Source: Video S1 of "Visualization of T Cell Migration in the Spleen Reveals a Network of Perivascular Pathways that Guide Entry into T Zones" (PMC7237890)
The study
The authors use intravital two-photon microscopy of the surgically exposed spleen in anaesthetised mice to ask how circulating T cells, released from the blood into the red pulp and marginal zone, reach the T zones.

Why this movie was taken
It is part of the first description of cell behaviour near the marginal zone, the area directly bordering the B cell follicles. The mouse is an untreated hCD2-DsRed animal (endogenous T cells red) given GFP+ B cells (green) 24 h earlier. The stack is 87 µm thick; the methods give one stack every 15-30 s. An overview comes first, with the T zone and follicle (FO) labelled, green lines for B cell tracks, and a thin white line for the approximate follicle border. Boxes 1 and 2 are then shown enlarged, one after the other; there, thicker blue lines trace selected T cells and a white line a selected B cell. Clock in min:sec in the enlarged view. Scale bars 60 µm (overview) and 10 µm (box 2 view).

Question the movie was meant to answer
How do T cells and B cells move, if at all, in the area just outside the follicle?

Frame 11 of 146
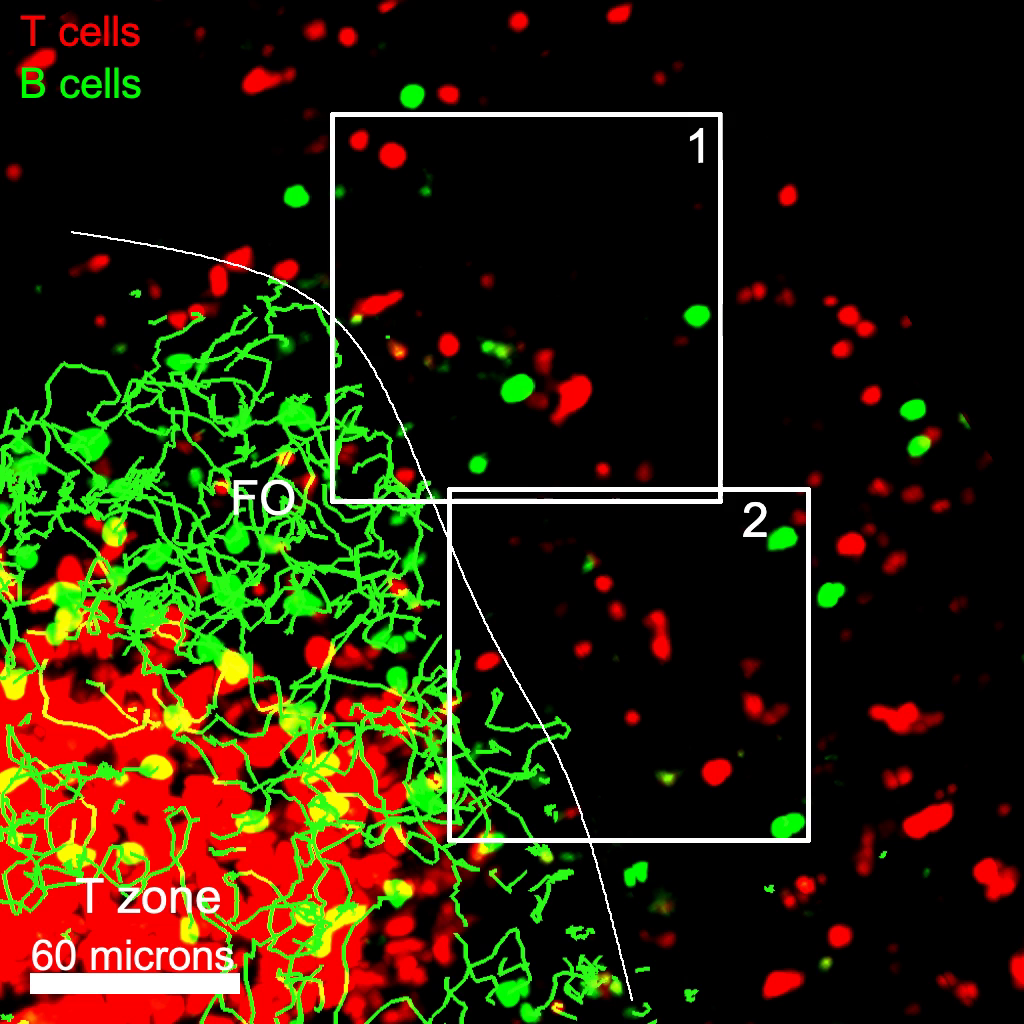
The spleen filters blood and is also where lymphocytes leave the circulation to search for antigen. Blood is released into the marginal zone and red pulp, and T and B cells must get from there into the white pulp. From other work, stromal CCL19 and CCL21 draw T cells through CCR7 into the T zone, while CXCL13 draws B cells through CXCR5 into follicles. How T cells cross the space outside the follicle is less clear: they could drift with blood, stick, or crawl along a guiding structure.

Here the compartments are well separated. DsRed T cells pack the T zone, while the transferred GFP B cells have populated the follicle within a day. Their winding, frequently turning tracks fill the follicle and mostly stop at its border, as expected of crawling cells retained there. Some tracks also overlie the T zone, through real B cell passage or because the thick stack superimposes depths.

Outside the border, T cells are sparse, with a few B cells among them. That space is not empty, since the host's own B cells, macrophages, stroma and red cells are unlabelled. Some T cells are rounded and others elongated, which hints at crawling, but a single frame cannot separate migration from flow or arrest. Boxes 1 and 2 will test this.

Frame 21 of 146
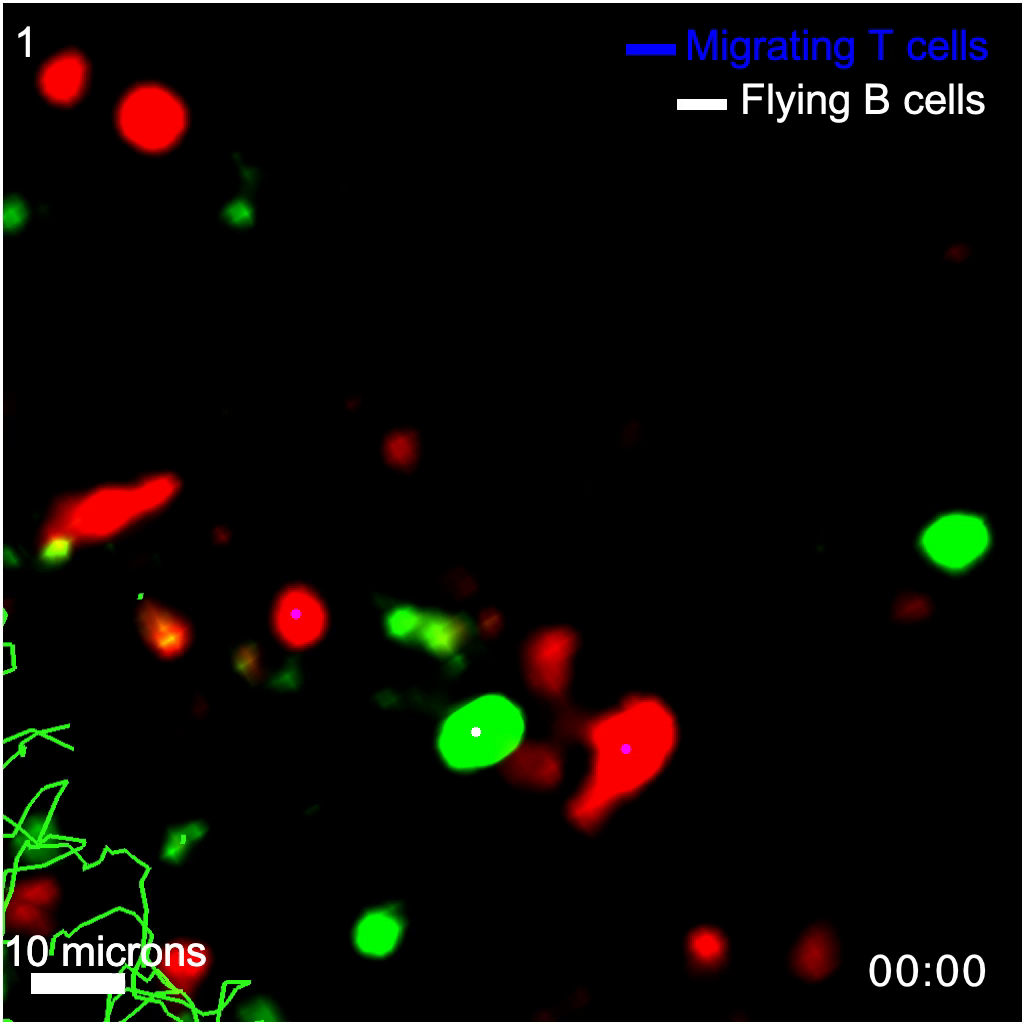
No biological time has passed: this is box 1 enlarged at 00:00, with the same cells in the same places, so it sets the starting point for comparing T and B cells just outside the follicle. The authors call the two marked T cells "migrating", but nothing has moved yet. One lies in a profile about 15 µm long, a broad body with a narrower extension. That could be a single polarised, crawling lymphocyte, but two overlapping cells, attachment or shear would look alike. The other marked T cell is compact, so shape alone does not identify the migrating cells.

The marked B cell is smooth and oval. The authors call it "flying", presumably meaning carried by blood, but no displacement is visible yet. Follicular B cell tracks reach only the corner of this region, and the bright B cells outside carry no long tracks, perhaps because they stay too briefly to follow. Crawling should give short, connected steps, whereas flow should give jumps or disappearance between stacks. Small, irregular bodies with mixed signal may be autofluorescent macrophages or cell fragments.

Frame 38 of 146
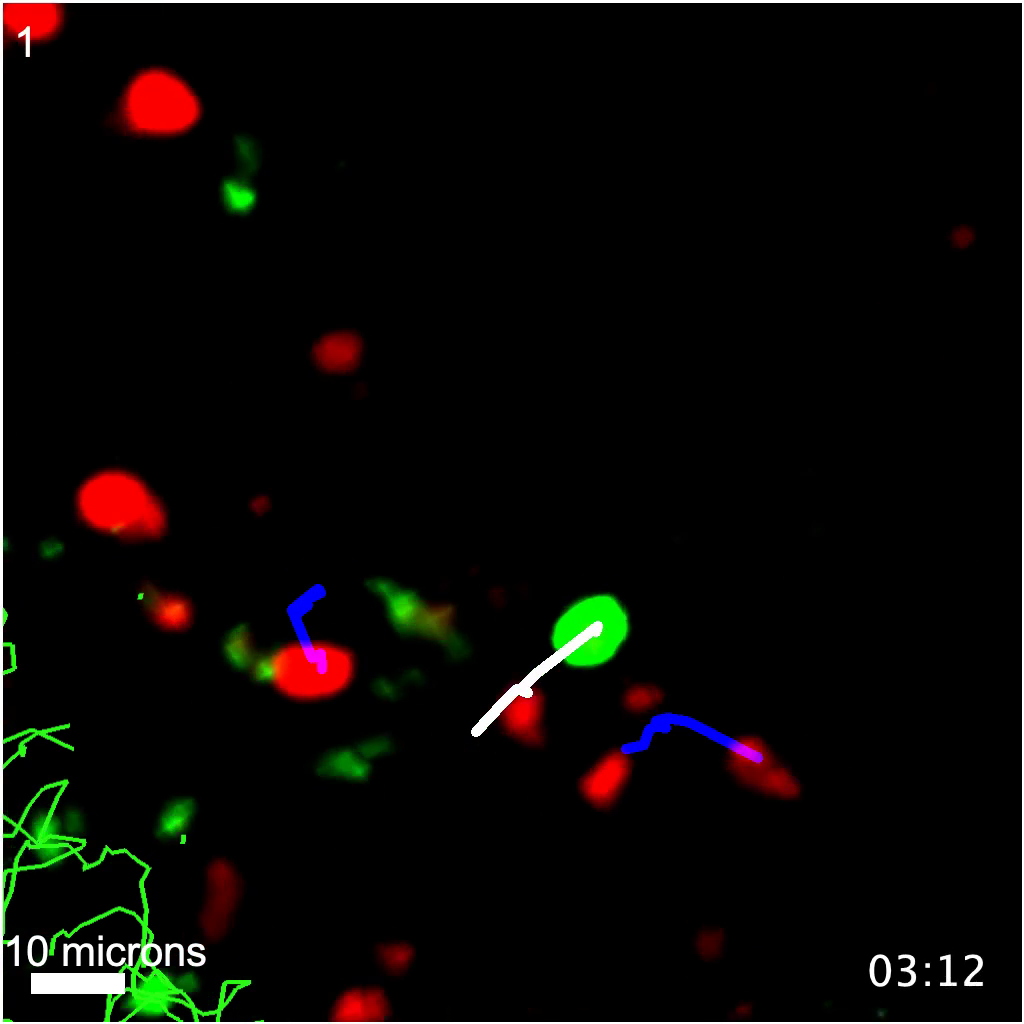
T cells outside the follicle are changing shape and moving in short, connected steps, which fits crawling. One marked T cell first doubles back, then turns and moves several micrometres, changing from round to oval. The other lingers for two minutes, then advances about 11 µm in 72 s, ending elongated and farther from the follicle. The 15 µm profile it started in resolves into two cells, because a small T cell stays behind where the extension was. Their different paths argue against shared flow or tissue drift. Actin-driven protrusion and contraction probably power them, but any guiding surface is unlabelled.

The marked B cell stays smooth and oval, moving about 16 µm away from the follicle in a nearly straight path with a pause. At roughly 5 µm/min it is not being swept freely by blood; it may be briefly held, slowly pushed or crawling. A second, bright B cell farther out moves the opposite way, about 14 µm toward the follicle by 02:24 at a similar slow speed, before it dims. One current could not carry both, so at least one is probably moving itself or sits in a different blood space. Another B cell nearer the follicle is gone by 00:24, which better fits rapid transit.

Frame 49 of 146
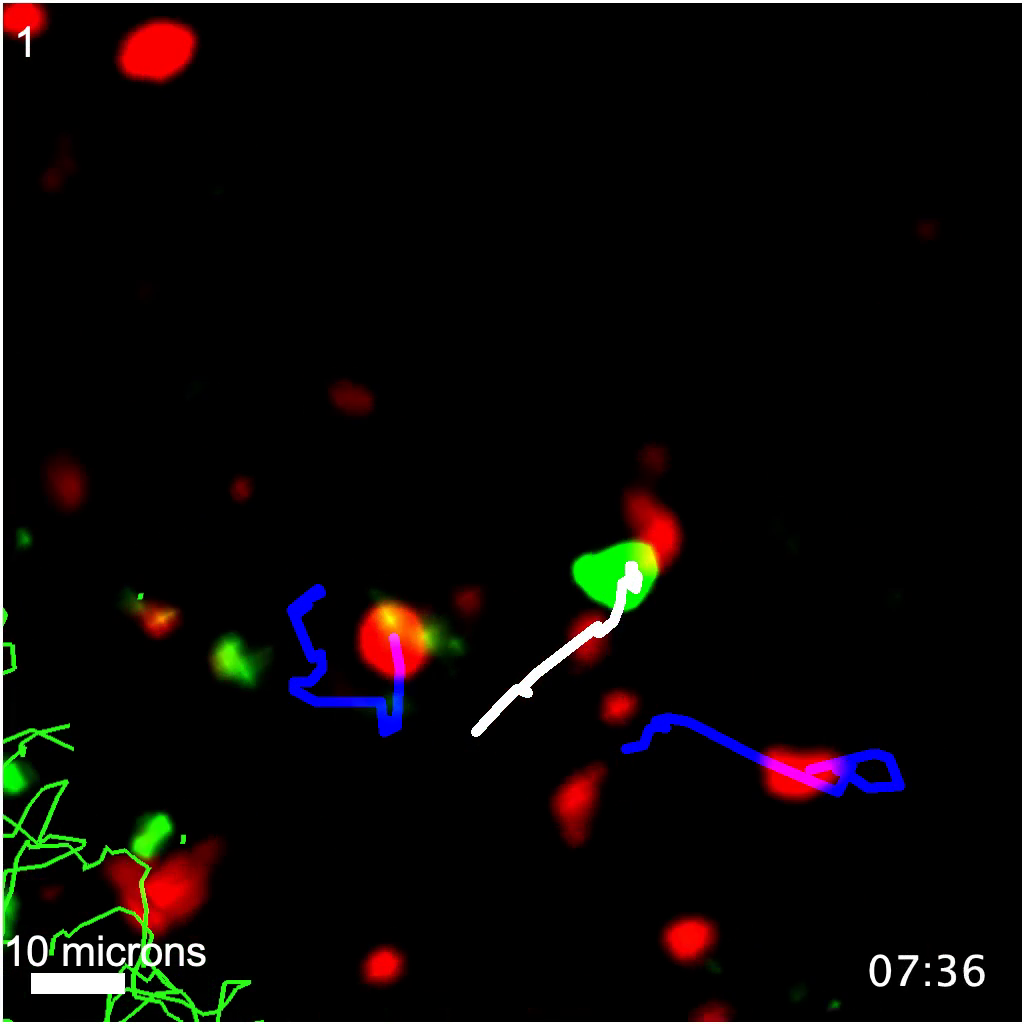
Both marked T cells outside the follicle are now changing direction independently, which strengthens the case for active crawling. The cell nearer the follicle turns back, covers about 6-7 µm in 24 s, rounds up and nearly stops for over a minute and a half, then shifts another 9-10 µm at a right angle. The other advances, loops and by 07:36 is stretched over ground it had already crossed, a reversal that steady flow would not produce. Small mixed-signal bodies stay put, so tissue drift is not the cause. One T cell now overlaps such a body, perhaps touching a macrophage, or lying at another depth.

The stop-and-go pattern suggests repeated loss and rebuilding of a leading edge, probably while adhering to an unseen support. Neither cell shows sustained progress toward the follicle.

The marked B cell moves about 5 µm, then hardly advances after 04:48, so it is probably lodged or adherent rather than carried by blood. A T cell arrives beside it and elongates as the B cell becomes angular, suggesting contact, though projection could mislead.

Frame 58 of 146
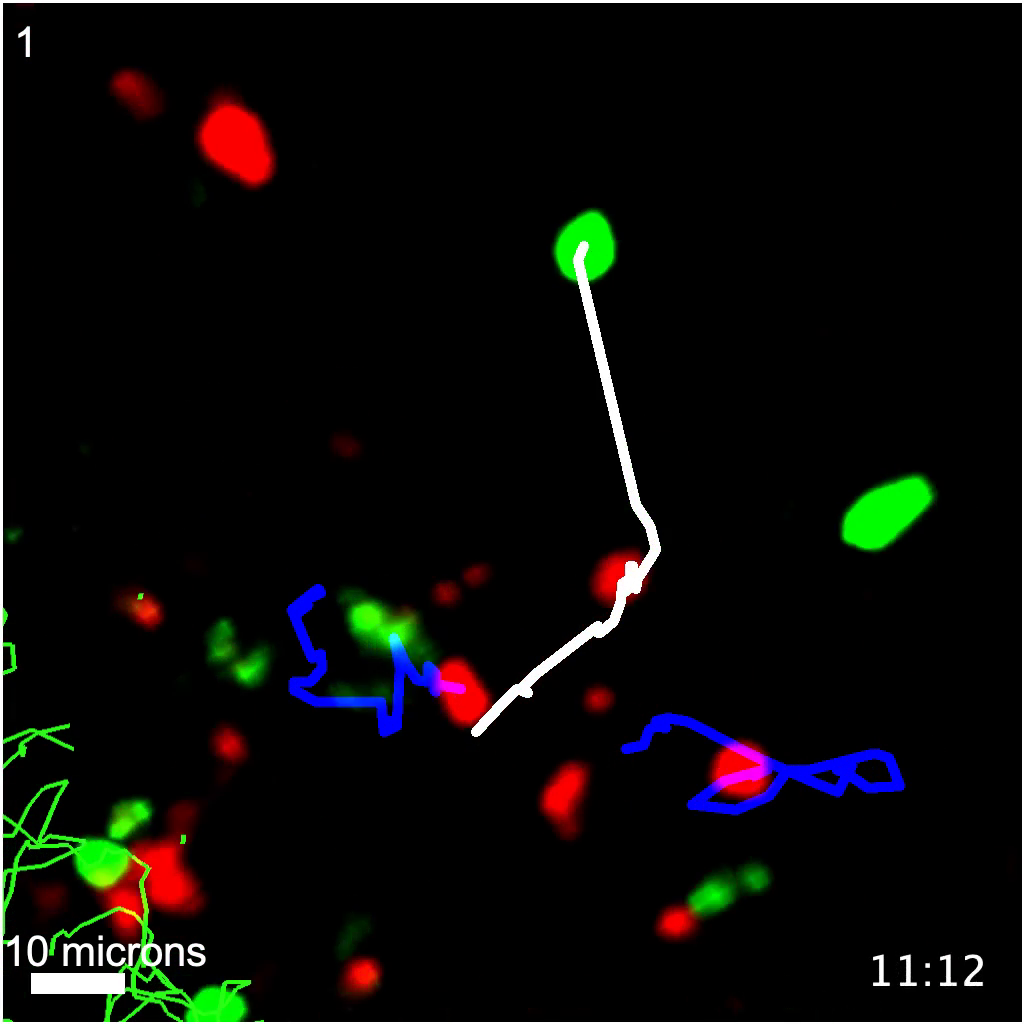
The marked B cell breaks free after minutes of near-arrest and is apparently carried off by blood flow, while T cells around it keep crawling. It inches forward by 2-4 µm per step from 09:12 to 10:24, then is 27 µm away in a straight line by the next stack at 10:48, and shifts only about 1 µm by 11:12. That is at least 65 µm/min, far above lymphocyte crawling; from other work, even the fast T cells of lymph nodes average little more than 10 µm/min (PMC4865483). The stop-jump-stop pattern suits a cell lodged or weakly adherent in an open blood space, then released and slowed again. A second B cell appears nearby and lingers for about two minutes, probably another temporary catch.

The T cell stretched against the marked B cell is gone by 08:00; another T cell beside it stays as the B cell departs, so flow does not sweep both equally, perhaps because of adhesion or depth.

One marked T cell elongates, advances about 10 µm, rounds up and doubles back. The other pauses, then slides off the mixed-signal body, which stays behind, so any contact was temporary. Neither is steadily approaching the follicle.

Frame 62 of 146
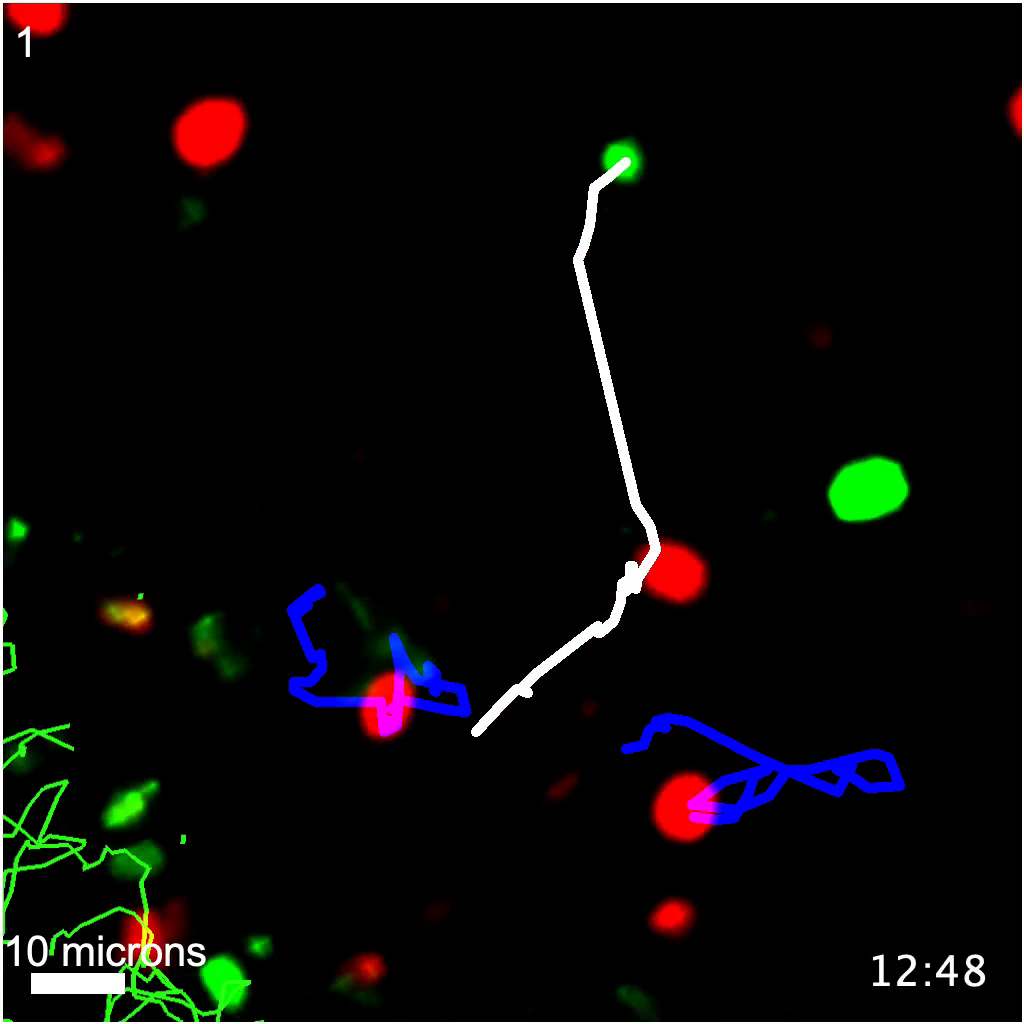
Both marked T cells crawl back over ground they have already covered, which is hard to explain by flow and suggests, without proving, that an unlabelled support limits their paths. The one nearer the follicle pauses for about 24 s, then backtracks roughly 8 µm. The other stretches, rounds up and shifts about 6 µm to the far end of its earlier loop. Both end slightly closer to the follicle, but their reversals so far make this weak evidence for directed entry.

The marked B cell keeps moving after its jump, about 10 µm in 96 s. That is slow enough for hindered drift or crawling, unlike the jump itself. Its shrinking profile may mean it is leaving the imaged depth. Another B cell rounds up and shifts only about 3 µm, probably held.

At the B cell's former resting place, a second T cell arrives beside the one that stayed; by 12:48 only the newcomer is visible. This could be a recurrent stopping site, although depth overlap could mislead.

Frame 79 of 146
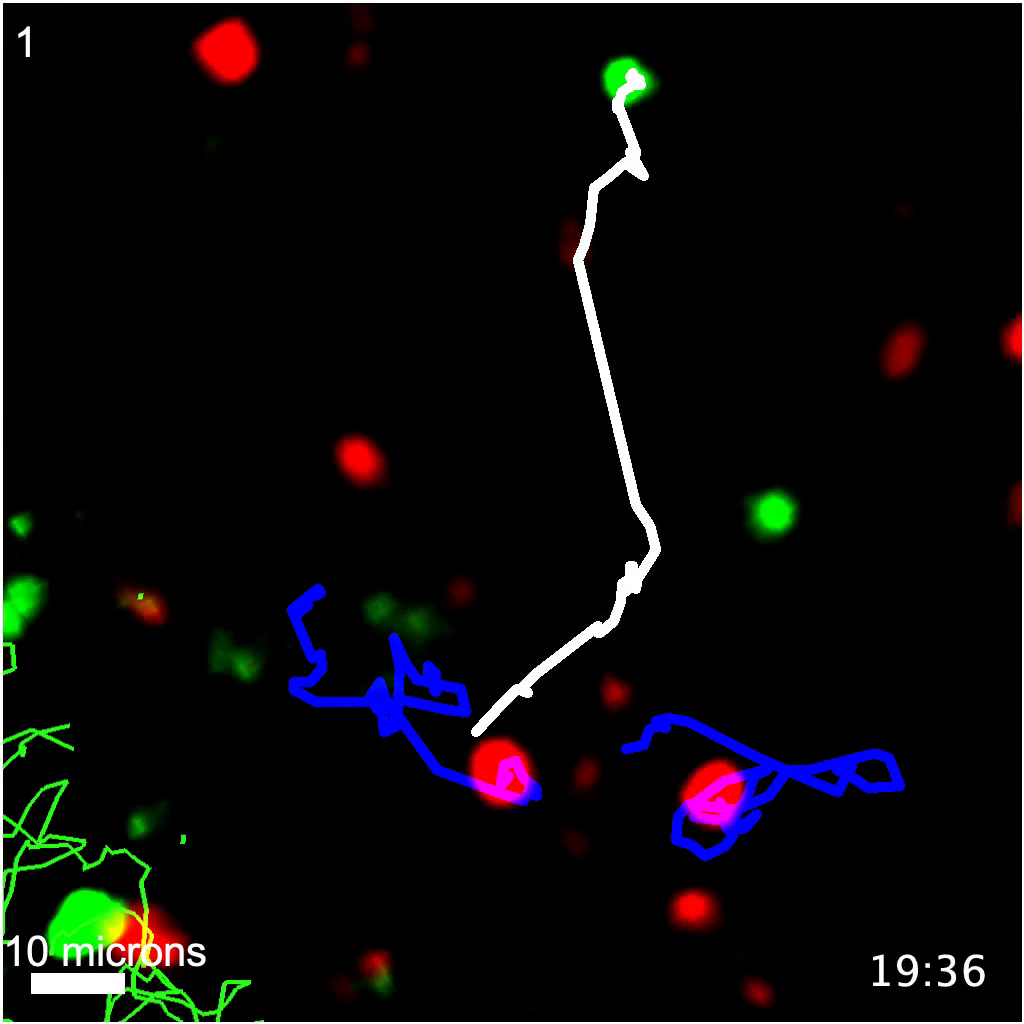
T cells outside the follicle switch between bursts of crawling and local probing, each on its own schedule. The marked T cell nearer the follicle barely moves until 14:00, then covers about 16 µm in 72 s, fast but plausible for a lymphocyte. It meets a small, stationary DsRed body, overlaps it until about 17:12, then backs off roughly 4 µm. This may be brief contact with a fragment or another cell, though depth overlap is possible. The other marked T cell loops within about 10 µm, ending near its start. Local adhesive or chemokine cues may hold it there, but neither T cell gets appreciably closer to the follicle.

The marked B cell moves about 6 µm between 14:00 and 15:12, then stays nearly still from 16:24, probably caught again. Its profile has enlarged, so it did not leave the imaged depth as I suggested. My recurrent stopping site also weakens: no T cell is seen there from 15:12 onward. Other T cells appear only briefly, fitting either flow or passage through depth.

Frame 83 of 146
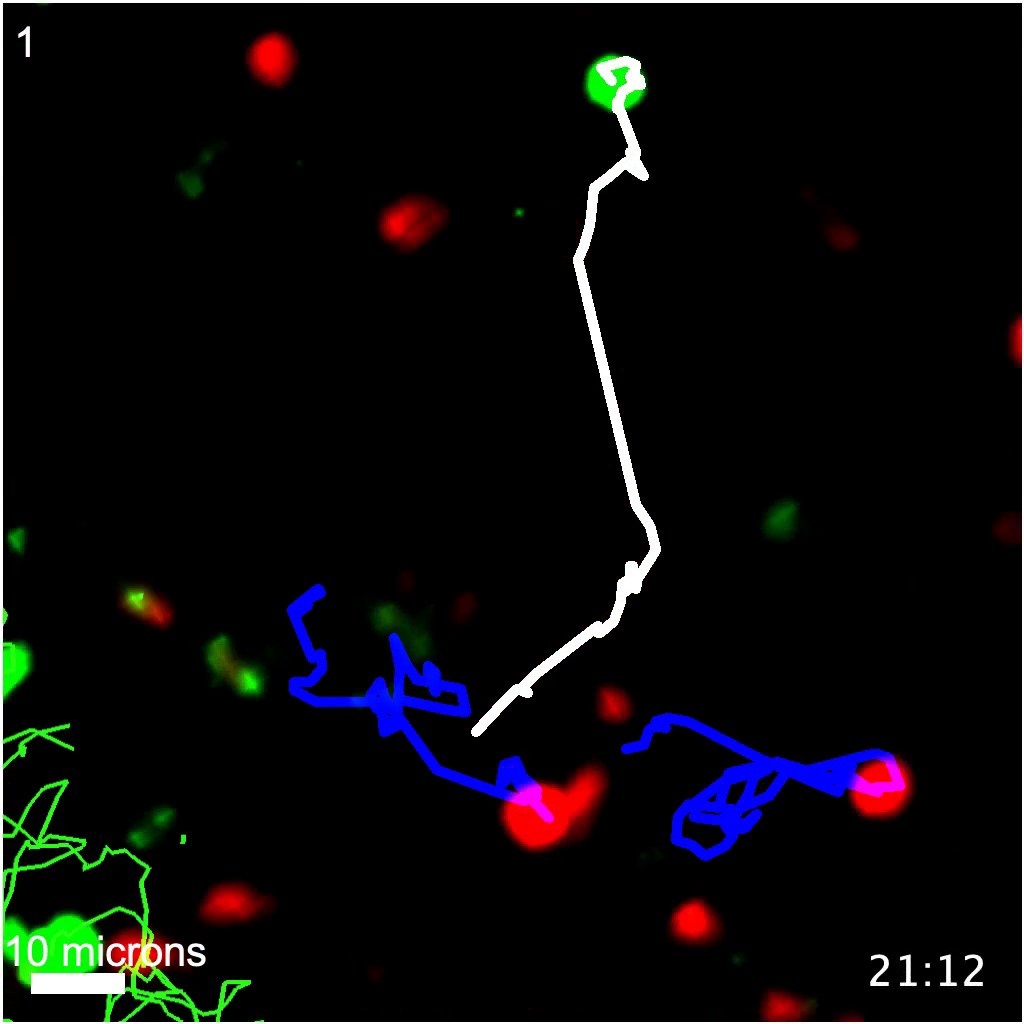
The marked T cell farther from the follicle switches from local probing to a fast run, and it does so along ground it has already crawled. It shifts only 3-4 µm until 20:24, rounded, then covers about 5 µm and another 10-11 µm in successive 24 s steps, returning to the far end of its earlier path. That last step is quick even for a lymphocyte, so flow may have helped, but repeating the route in both directions fits crawling on a persistent, unlabelled support better than drift. The run takes it away from the follicle.

The other marked T cell creeps about 6 µm and meets a DsRed body that was separate at 19:36. They abut by 20:48, suggesting renewed contact with another T cell or a fragment, unless they merely overlap in depth.

The marked B cell stays within a few micrometres, still held. A second B cell fades and brightens in place, so it is probably also retained while shifting slightly in depth.

